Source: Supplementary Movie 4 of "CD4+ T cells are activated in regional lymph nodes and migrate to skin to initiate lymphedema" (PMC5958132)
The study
The authors injure lymphatics surgically in mice, either in the tail or by removing the popliteal lymph node with its surrounding fat pad and its incoming and outgoing lymphatic vessels (popliteal lymph node dissection, PLND), and study the part played by immune cells and their products in lymphedema.

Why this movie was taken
It shows the hindlimb of an anaesthetised adult female mouse lacking inducible nitric oxide synthase (iNOS knockout) after PLND; the paper images these mice 4 weeks after surgery. Indocyanine green (ICG), a near-infrared dye, was injected into the skin of the first webspace of the dorsal hindfoot, and the mouse moved freely for 30 min before imaging. Single greyscale panel: bright signal is ICG, which is used to follow collecting lymphatic vessels. In the paper, ICG intensity over time in a region over the dominant collecting vessel is used to count contractions per minute. Other movies show CD4 knockout mice, CD4 knockout mice given CD4+ T cells, and wild-type mice. 297 frames; no clock or scale bar is printed, and frame interval, scale and limb orientation are not stated.

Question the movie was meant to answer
Does the ICG signal in the collecting lymphatic vessels of an iNOS knockout hindlimb change over time after PLND, and if so where and how often?

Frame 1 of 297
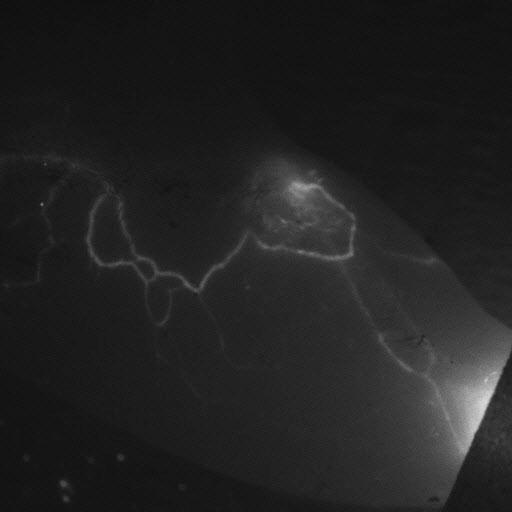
Collecting lymphatics are draining ICG out of the hindlimb of a mouse that lost its popliteal node and the connecting vessels. ICG binds protein in tissue fluid, enters initial lymphatics and passes into collectors. There, lymphatic muscle cells squeeze each valve-bounded segment in turn, pushing lymph toward the body. In other work, endothelial nitric oxide (NO) helps the muscle relax between beats, while iNOS-expressing inflammatory cells around injured collectors flood them with NO and blunt pumping. Without iNOS, that brake should be missing, so the movie probes whether these vessels visibly pump.

At this moment lymph has a continuous-looking but roundabout route. A thin collector leaves the brightest tissue, probably nearest the injected foot, splits around a small loop and runs faintly to a much brighter, tortuous chain of vessels with loops and fine side branches. These are probably collateral paths around the excised node, though they could predate surgery. A hazy patch with fine strands beside the bright bend suggests dye in dermal lymphatics or leaked into tissue, possibly near the surgical site. The thin collector is unevenly filled, brighter along the loop than above it, which could reflect a passing bolus or just vessel depth. One frame cannot show contraction.

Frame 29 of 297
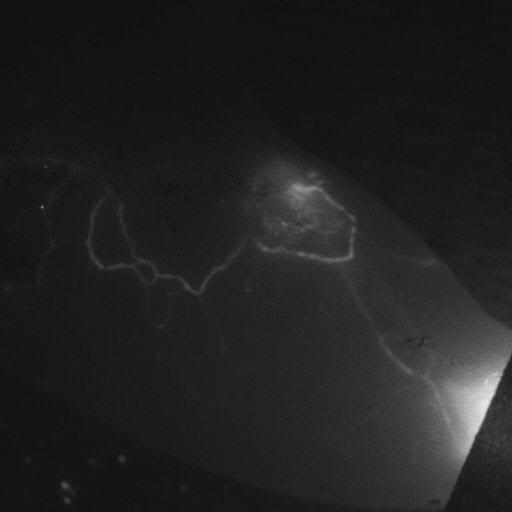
The thin collector is pumping briskly, its lymphatic muscle clearing and refilling short segments every few frames. The limb that forms one side of the small loop empties at least seven times by frame 29, losing roughly 40–60% of its ICG signal at each beat and recovering by the next frame. The stretch above it also empties about seven times, often only two or three frames apart. Neighbouring vessels such as the bright bend do not flicker with these beats, so limb movement or lighting cannot explain them.

The two segments often beat out of step, so each valve-bounded piece probably follows its own pacemaker rather than passing every bolus on in strict order. The passing-bolus reading of the uneven filling is supported, though flow toward the bright bend is still inferred from the dye source.

The tortuous chain beyond shows no matching beats. It and its fine branches dim sharply in the first dozen frames, while the limb settles slightly, so a change of pose or focus may contribute to what looks like clearance. Vigorous pumping is therefore present without iNOS, at intervals close to the limit of what this frame spacing resolves.

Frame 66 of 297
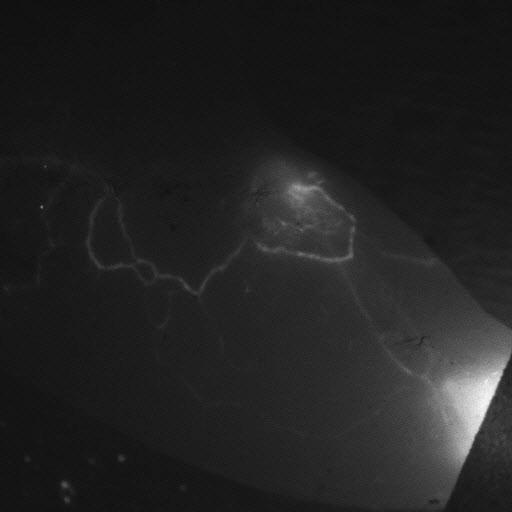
The thin collector keeps pumping at short, uneven intervals. Its loop limb empties strongly five times between frames 30 and 66, with shallower beats between, and the stretch above it empties about eight times, roughly every three to eight frames. Each beat is brief: the segment loses a third to two thirds of its ICG signal and has usually refilled within one or two frames. Without a frame interval this cannot become contractions per minute.

The clearest ejection comes at frame 52, when the limb loses about two thirds of its signal just as the stretch above is at its fullest. This fits lymphatic muscle pushing a bolus toward the bright bend, with valves probably preventing its return. Most beats do not show so clean a handoff, and at frame 66 the limb and the stretch above are both dim, so neighbouring segments sometimes contract close together.

The tortuous chain beyond goes on dimming slowly without local beats, so visible pumping is still concentrated in the collector that feeds it.

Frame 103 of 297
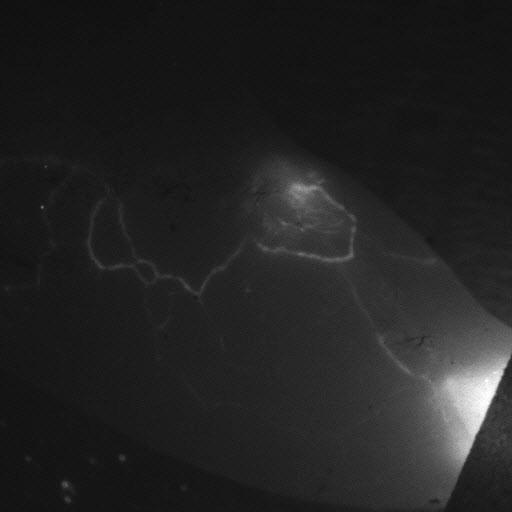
The thin collector is still pumping strongly, and its lymphatic muscle runs through a cluster of fast beats. The loop limb empties about seven times in this interval, five of them only three to five frames apart near frames 78 to 93, and it loses about 40–60% of its ICG at the strongest. At frame 102 it empties again, and by frame 103 it has already refilled. Refilling is thus nearly complete within one or two frames, which suggests ready inflow from the dye-rich tissue and a vessel that relaxes well between beats.

The stretch above beats more weakly now, with only two falls as deep as the earlier ones and several shallower ones. The segments therefore keep separate rhythms, and the strength of one does not predict the other. The piece beside the dye-rich tissue also keeps flickering empty and full, so three successive segments are active.

The tortuous chain shows no beats in step with the collector. It continues to dim slowly.

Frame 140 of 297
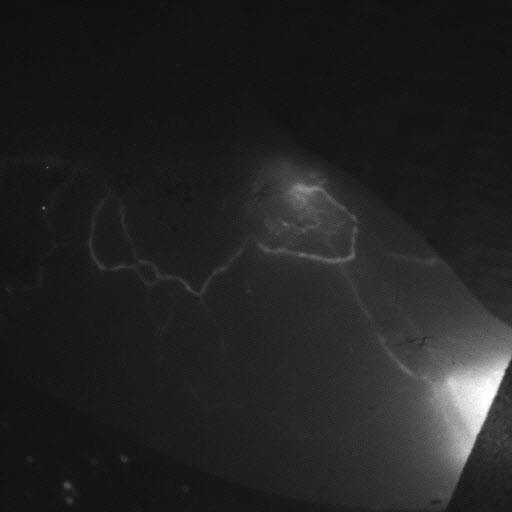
The thin collector is still pumping, but the work shifts from the loop limb to the segments on either side of it. The limb now empties strongly only three times, near frames 109, 119 and 138, by about 40–50%, and stays well filled between. The stretch above empties more often, with at least five strong beats and several shallower ones every few frames. The piece beside the dye-rich tissue also empties about eight times.

When that first piece empties, the stretch above tends to brighten in the same frame while the limb changes little, as if a bolus is passed along a column of lymph already filling the limb. This is the expected direction, from the foot toward the bright bend. Valves probably hold the column while the first piece refills. Stroke volume in the limb may be falling because it is filling more, or its pacemaker may be slowing.

A faint strand runs parallel to the collector and seems to continue the outer arm of the "small loop", so that loop may be two neighbouring vessels rather than a closed ring. The tortuous chain shows no emptying in step with these beats.

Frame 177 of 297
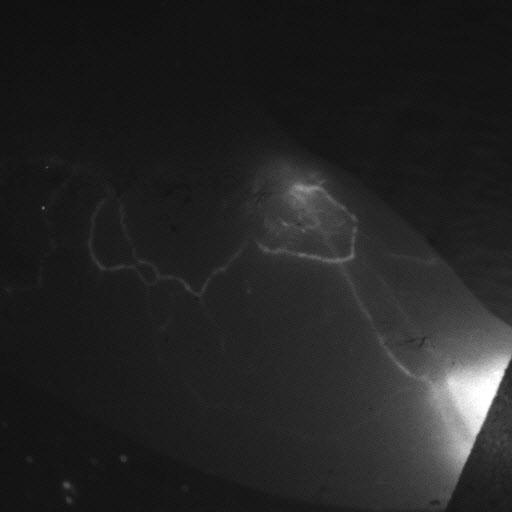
The thin collector keeps pumping while it becomes fuller. At frames 148, 156 and 165 the loop limb loses about a third to nearly a half of its ICG and the stretch above empties in the same frame, so a long length of vessel now contracts nearly together. The stretch above beats about ten times in all, every two to four frames at first and more widely after frame 165.

Around frame 172 the pattern changes. The piece beside the dye-rich tissue suddenly loses nearly half its signal as the limb and upper stretch brighten in that same frame, then both fade in the next. This is direct support for a bolus moving from the source toward the bright bend.

A faint line runs past the bend into the hazy patch, and it empties and fills in step with the upper stretch. It is therefore probably the collector's own continuation, crossing the bend to reach the patch, rather than a separate branch. The parallel strand does not share this rhythm, which supports a second vessel. The tortuous chain still shows no beat-locked change.

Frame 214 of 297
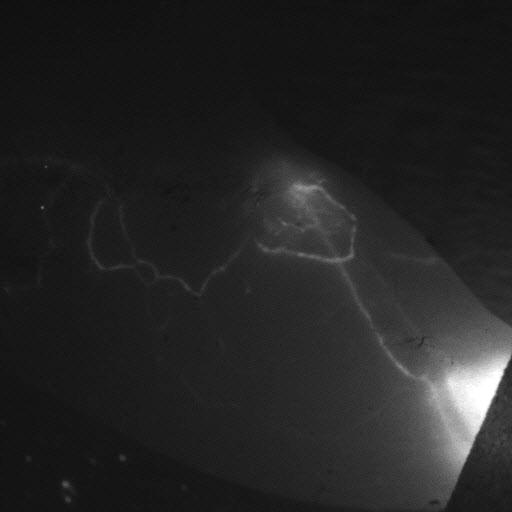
The thin collector passes boluses forward one after another, with its first segment acting as the driver. The piece beside the dye-rich tissue empties six times between frames 179 and 201, losing about 40–50% of its signal. In the same frame the loop limb brightens by nearly a fifth, and in the next frame the limb and the stretch above fade again. This order, repeated at each beat, shows lymph moving from the source toward the bend, with valves probably stopping its return. The stretch above contracts six times, the last at frame 208, and then fills steadily to a strong signal by frame 214.

The baseline of the whole collector rises as it pumps, so more dye or lymph now stays in it between beats. More inflow from the dye-rich tissue could do this, and so could a stroke that ejects a smaller share of what the segment holds.

The line past the bend runs clearly from the collector into the bright spot of the hazy patch and pulses with the upper stretch. Lymph thus probably reaches the patch first. The near part of the chain brightens briefly around frames 194 and 197, close to collector beats, perhaps as boluses reach it.

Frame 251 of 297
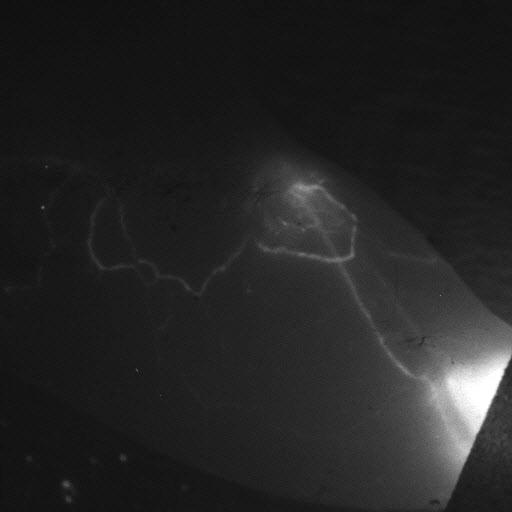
The thin collector now beats less often but each beat is decisive. Its upper stretch contracts at frames 220, 235 and 243, losing 37–50% of its ICG signal within one frame, recovering most of it in the next and refilling over several more. The line past the bend loses more than half its signal in the same frames, so the muscle of the collector and its continuation contract as one unit. The loop limb stays full and dips by only about a tenth just afterwards, as if supplying the refill.

Each contraction is followed by a brightening that travels outward. The bend near the hazy patch brightens at once, the near part of the chain peaks about one frame later, 22–33% brighter, and its far part about two frames later. The chain is therefore carrying the collector's output, entering probably at the bright spot in the patch and leaving along the bend. A pressure wave that widens the chain could run ahead of the lymph itself.

Beats are 8 to 15 frames apart, against about three early on. NO from iNOS cannot explain this slowing. Anaesthesia may contribute, as isoflurane and pentobarbital are reported to inhibit mouse lymphatics (PMC13568506), and so may increased throughflow, which lowers contraction frequency and amplitude in isolated rat vessels (PMC12148206).

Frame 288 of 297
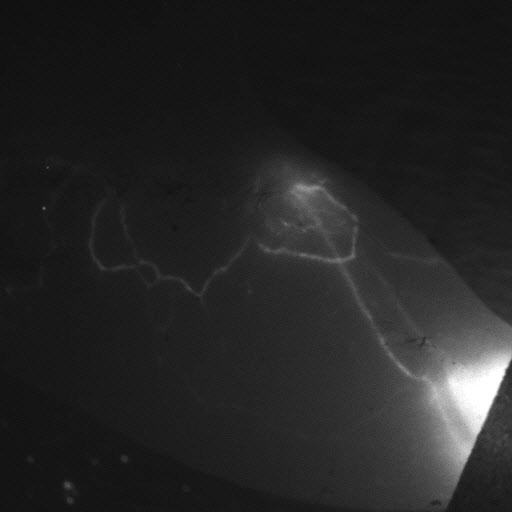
The thin collector contracts twice in this interval, at frames 260 and 279, so it is slow but not quiet. Its upper stretch loses 38% and then 48% of its ICG signal within one frame, and the line past the bend loses about 60% with it. Most of the signal returns in the next frame. The beats are 17 and 19 frames after the ones before them, the longest intervals so far. The loop limb hardly changes, so it now serves mainly as a filled reservoir that supplies the beating stretch.

Both beats send a wave of brightening through the outflow path. The bend near the hazy patch responds in the same frame, the near part of the chain becomes about a third brighter, and its far part peaks two or three frames after the beat, more than a quarter brighter. Long filling with a strong stroke may deliver a larger bolus each time, which could be why these waves are easy to follow.

The parallel strand becomes more distinct toward the end without sharing the beat. It may be filling slowly, although slight limb movement could also sharpen it. Without a frame interval or matched wild-type rate, this cannot show how iNOS loss alters pumping.

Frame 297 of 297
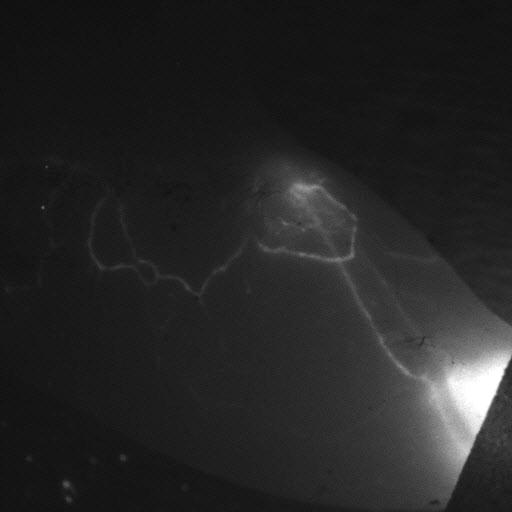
The thin collector makes one more definite contraction, at frame 289, then stays filled to the end. Its upper stretch loses about 39% of its ICG signal in a single frame and is full again in the next. The line past the bend dims with it by over 40%, while the bend it crosses stays bright, so muscle contraction explains the change better than focus or limb movement. The curved limb holds its dye as before.

This beat comes only 10 frames after the previous one, so the slow rhythm remains irregular. The final eight frames without a beat fall within the usual pause between contractions and do not show that pumping has stopped.

The chain answers weakly this time: its near part brightens by about 14% and its far part by about 11% over the next two frames. Fast refilling with a small downstream pulse suggests a smaller bolus, although the brightness of narrow vessels is only a rough guide to volume. ICG lingering in the filled collector between beats does not show how fast lymph moves, but the pulse reaching the chain indicates that the path ahead of it is open.

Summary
Collecting lymphatics carry ICG-labelled lymph away from the foot as lymphatic muscle squeezes successive segments and valves, known from other work, limit backflow. In this iNOS knockout hindlimb after PLND, a thin collector pumps from the first frames to the last. It probably crosses the bright bend and enters the bright spot of the hazy patch, since the line past the bend empties in step with the collector. Lymph then appears to leave along the bend into the tortuous chain, probably a collateral route around the excised node.

The pumping changes character. Through frame 103 the loop limb empties strongly 19 times and the stretch above 17 times, often only two to five frames apart and only loosely coordinated. From about frame 172 to 201 the piece beside the dye-rich tissue empties and the limb brightens in the same frame, a clear forward handoff. After frame 208 the upper stretch and its continuation contract together, 8–19 frames apart, while the limb stays full. The collector's baseline signal rises as the dye-rich tissue brightens.

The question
Largely answered for where and how often in frames. ICG changes abruptly and repeatedly in the thin collector. The loop limb loses at least 30% of its signal about 25 times, all by frame 165. The upper stretch does so about 37 times, with the last six beats at frames 220, 235, 243, 260, 279 and 289. Most beats last one frame, so a few may be missed. The chain does not empty, but after each late beat its near part brightens by 14–37% within about a frame and its far part by 7–29% about two or three frames after the beat. Without a frame interval I cannot give contractions per minute.

In the paper's other movies, a CD4 knockout collector also beats every few frames and spaces its beats out as it fills late on. The two main wild-type collectors mostly show only slow drift, while a small side vessel beats. This fits pumping being preserved without iNOS, but single movies of unstated timing cannot establish the effect.

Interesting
1. Frequent, uncoordinated beats give way to sparse beats of a long segment as the collector fills. Greater throughflow might slow the pacemaker, since imposed flow lowers contraction frequency and amplitude in isolated rat vessels (PMC12148206), or anaesthesia might. I am confident of the change and unsure of the cause. Faster imaging with controlled anaesthetic depth, inflow pressure and endothelial NO synthase blockade would help.

2. The line past the bend is faint early but already pulses with the collector, and it brightens about threefold. It is therefore probably not a newly opened route but the collector's continuation gaining dye. I am fairly confident of the shared rhythm, less so of where it joins. Dye tracking at higher magnification and whole-mount podoplanin and smooth muscle actin staining could tell.

3. The late beats send a brightening wave down the chain, whereas the frequent early beats leave no measurable wave. Larger boluses after longer filling, or more dye per bolus, could explain this. The chain's far portions and fine branches also dim, mostly in the first dozen frames as the limb settles and more slowly afterwards, so focus, pose and bleaching may contribute. Bead tracking would separate moving lymph from a pressure wave, and calibrated recordings would test the dimming.

